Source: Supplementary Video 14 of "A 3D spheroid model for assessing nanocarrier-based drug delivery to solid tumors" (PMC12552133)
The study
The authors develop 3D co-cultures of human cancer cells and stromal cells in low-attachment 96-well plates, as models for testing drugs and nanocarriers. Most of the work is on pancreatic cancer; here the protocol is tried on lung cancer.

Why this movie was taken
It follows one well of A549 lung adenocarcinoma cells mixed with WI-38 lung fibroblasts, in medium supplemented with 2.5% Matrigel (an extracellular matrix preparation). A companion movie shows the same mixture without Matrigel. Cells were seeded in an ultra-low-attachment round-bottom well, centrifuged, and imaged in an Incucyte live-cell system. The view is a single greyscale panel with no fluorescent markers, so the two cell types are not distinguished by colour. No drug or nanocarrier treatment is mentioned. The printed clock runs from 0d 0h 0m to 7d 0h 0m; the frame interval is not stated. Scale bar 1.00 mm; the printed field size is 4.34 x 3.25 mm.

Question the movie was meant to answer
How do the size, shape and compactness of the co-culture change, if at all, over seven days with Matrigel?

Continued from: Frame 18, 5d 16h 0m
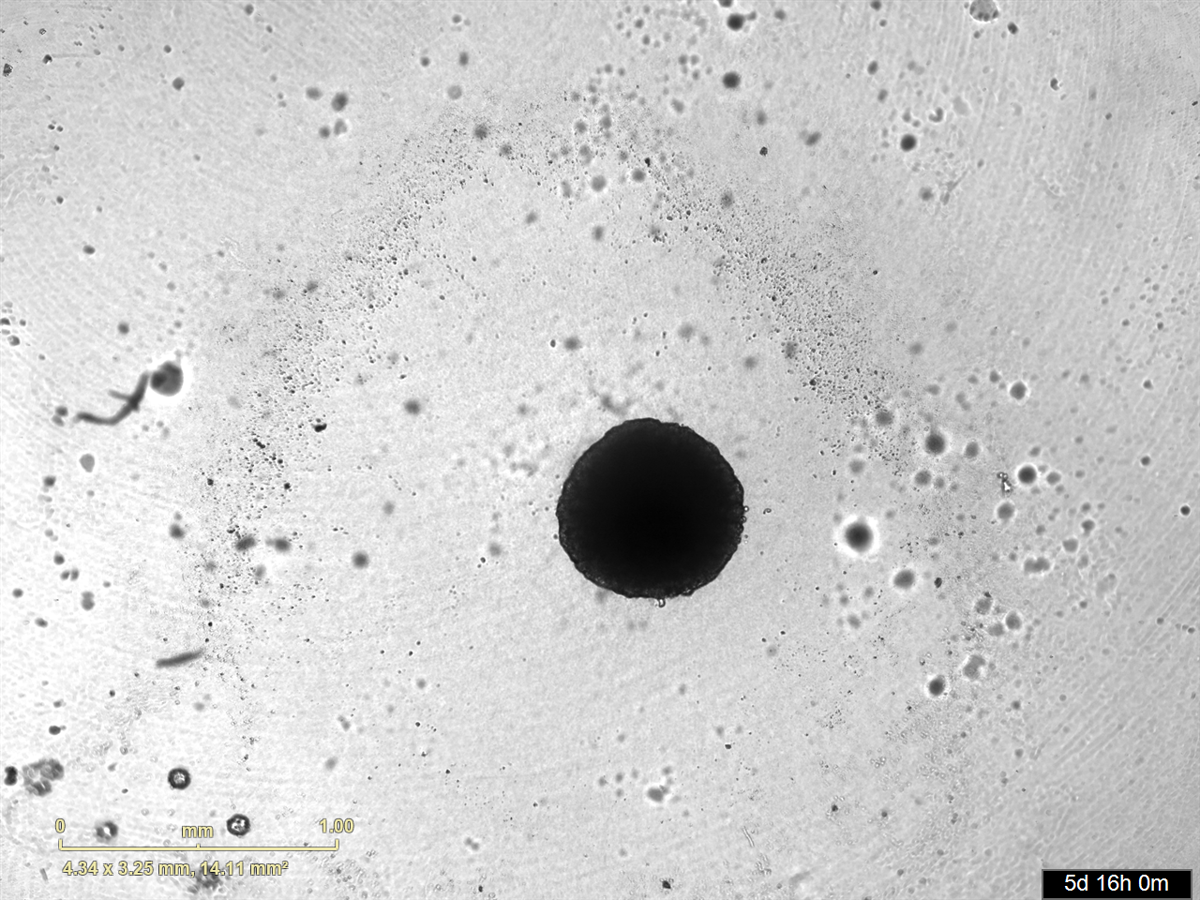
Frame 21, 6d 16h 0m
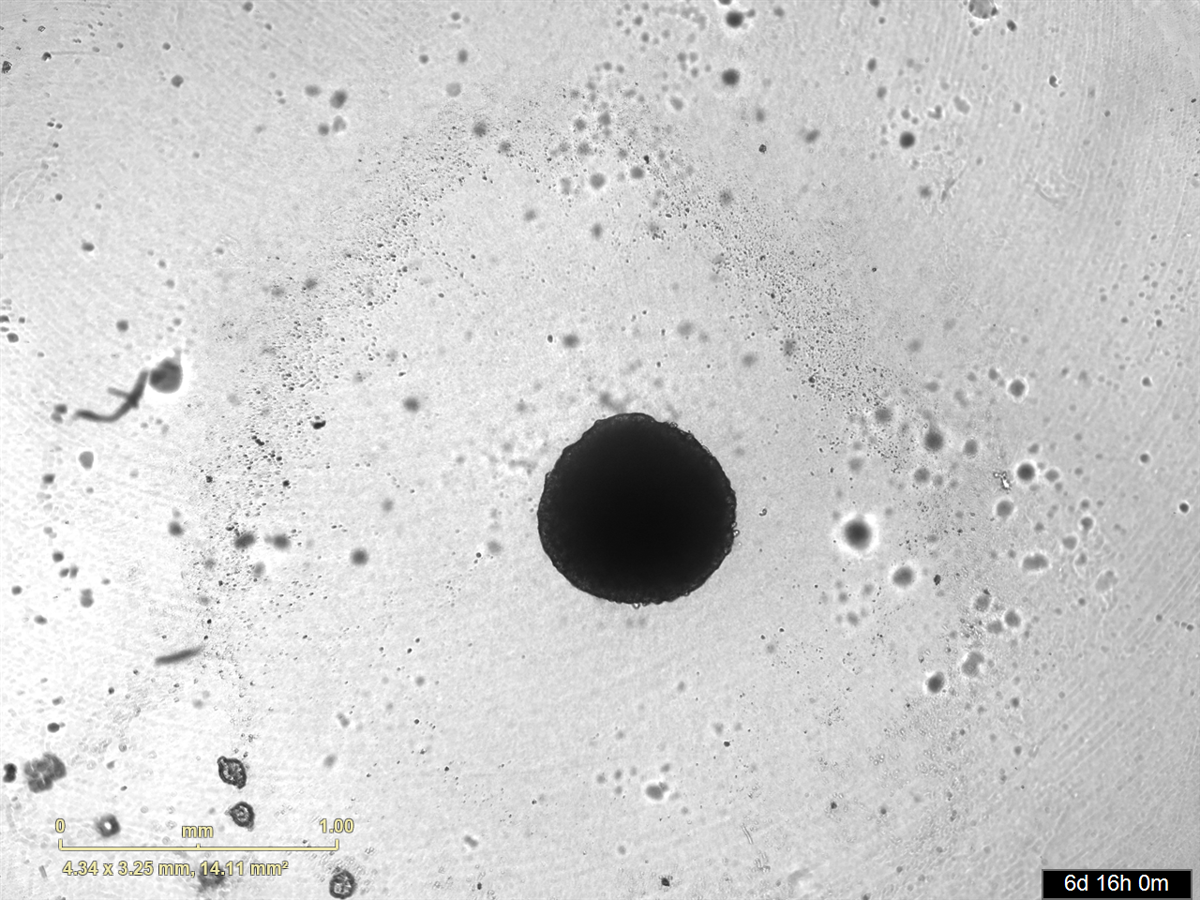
The spheroid keeps growing as one tight body, with no sign of a plateau. It reaches about 0.72 by 0.69 mm, adding roughly 11% to its projected area in even steps. That weakens my suggestion that growth was slowing; the diameter widens by about 0.035 mm in the day, as it has on most days. If the body is near-spherical, its volume still doubles in four to five days, so division probably outpaces loss by a steady margin despite poorer supply to the core.

Surface cells hold a near-circular edge, broken only by a low bulge of about 0.01 mm at the top that was already present a day ago, so cohesion keeps up with expansion. A few rounded cells still stud the right and lower margins, perhaps dividing or loosening.

The spheroid drifts back left by about 0.05 mm, and those rim cells, if the same ones, shift clockwise by roughly 10°, which suggests passive turning of an unanchored body. The small fragment stays in place as the margin leaves it, so it is no longer attached, though its origin remains uncertain.

Toward the lower left of the well, small textured bodies about 0.09 mm across grow slightly, change shape and put out blunt points, and another enters the field. They are probably small clusters of cells that were not gathered into the main mass.

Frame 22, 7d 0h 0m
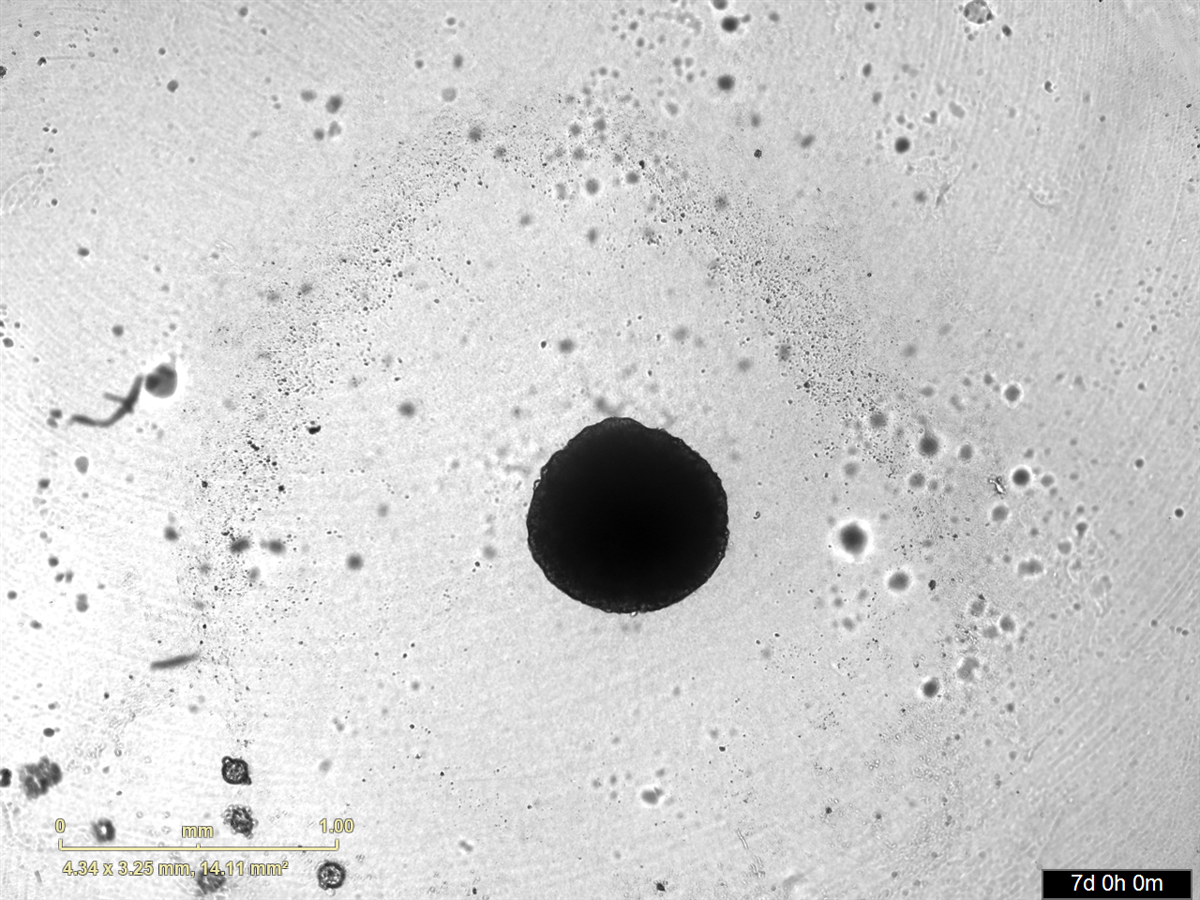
The spheroid is still slowly expanding as one cohesive body when the movie ends. It reaches about 0.73 by 0.71 mm, with about 4% more projected area in eight hours, which matches the previous day's pace and fits division still modestly outpacing loss. Since the end of compaction its area has risen roughly 1.8-fold, which would more than double its volume if near-spherical.

Its outline keeps the low bulge at the top and a flatter upper-right shoulder, so growth or surface tension may vary locally. The rounded cells on the right rim no longer project, one or two now show on the left, and a single one stays at the lower edge. They may have flattened, been shed or rotated out of view. No strands invade the medium. Toward the lower left of the well, one of the small satellite bodies is now fringed by rounded cells, which supports reading it as a cell cluster.

The mixture therefore compacts quickly, then grows for days. In the companion well without Matrigel, the same mixture ends as a ragged, multi-lobed mass, so Matrigel probably helps gather and round these cells; one well of each cannot prove it. The opaque core leaves viability and fibroblast position unknown.

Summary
A549 cells and WI-38 fibroblasts, denied a surface to grip, built a spheroid by holding on to each other and probably to Matrigel. At 0 h they were a loose, centrifuged sediment of about 1.4 by 1.9 mm. By 8 h they had gathered into a lobed aggregate with about one-sixth of that projected area, and by 16 h into a smoother oval of 0.52 by 0.56 mm. Cadherin and integrin adhesion with actomyosin contraction probably drove this; no marker shows these molecules or which cell type pulls. From 16 h to 1d 16h the area held while the body became less elongated and nearly opaque. From about 2d it expanded, reaching 0.60 mm at 3d 16h, 0.68 by 0.66 mm at 5d 16h and 0.73 by 0.71 mm at 7d. Division probably modestly outpaced loss. The surface cells tightened into a cohesive edge without lasting invasive strands, and the whole body drifted unanchored.

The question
The movie answers clearly for size and shape, and partly for compactness. The co-culture shrinks eight- to ninefold in projected area by 16 h (frames at 0d 0h, 8h and 16h), then grows about 1.8-fold by 7d (frames at 3d 16h, 5d 16h and 7d). A pear-shaped sediment becomes an oval and then a nearly circular spheroid, with a low bulge at the end. Merging cell borders and darkening show early consolidation, and no later loosening is visible, but opacity mixes thickness with density, so later packing cannot be measured. The companion movie without Matrigel starts from a similar sheet, but the sheet breaks into clumps by 8 h, leaves islands outside for days, and ends at 7d as a ragged, multi-lobed mass of about 0.75 mm² against 0.40 mm² here. Matrigel therefore probably promotes gathering and rounding. That rests on one well each, and replicates are needed.

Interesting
First, the aggregate became much darker after its area stopped falling (16 h to 1d 16h). A flattened mass may have thickened, as mammary cell aggregates do between 24 and 48 h (PMC6361217), or packing and fibroblast matrix may have increased. The darkening is clear, its cause uncertain. Side-view light-sheet imaging, collagen staining and myosin inhibition would separate these.

Second, from 2d the diameter grew by about 0.035 mm per day without a plateau. A straight line fits slightly better than exponential growth with a four-day volume doubling, as division confined to an outer shell would predict, but the difference is too small to exclude slow division throughout. In another A549–fibroblast co-culture, 38% of cells carried the cycling marker Ki67 at five days and tumour cells came to outnumber fibroblasts by ten (PMC3963897). I am confident of the growth, not of its location. EdU, hypoxia and death markers in sections, with each cell type labelled, would test it.

Third, small textured bodies far from the spheroid, toward the lower left, enlarge from about 0.05 mm at 1d to 0.08 mm at 4d 16h and 0.11 mm at 7d. One clearly merged with a neighbour, another enlarged without a visible merger, and at 7d one is fringed by rounded cells. They are probably satellite clusters grown from ungathered cells; my confidence is moderate, since some of the gain is merging and they move between frames. Nuclear and viability dyes with frequent tracking would decide.

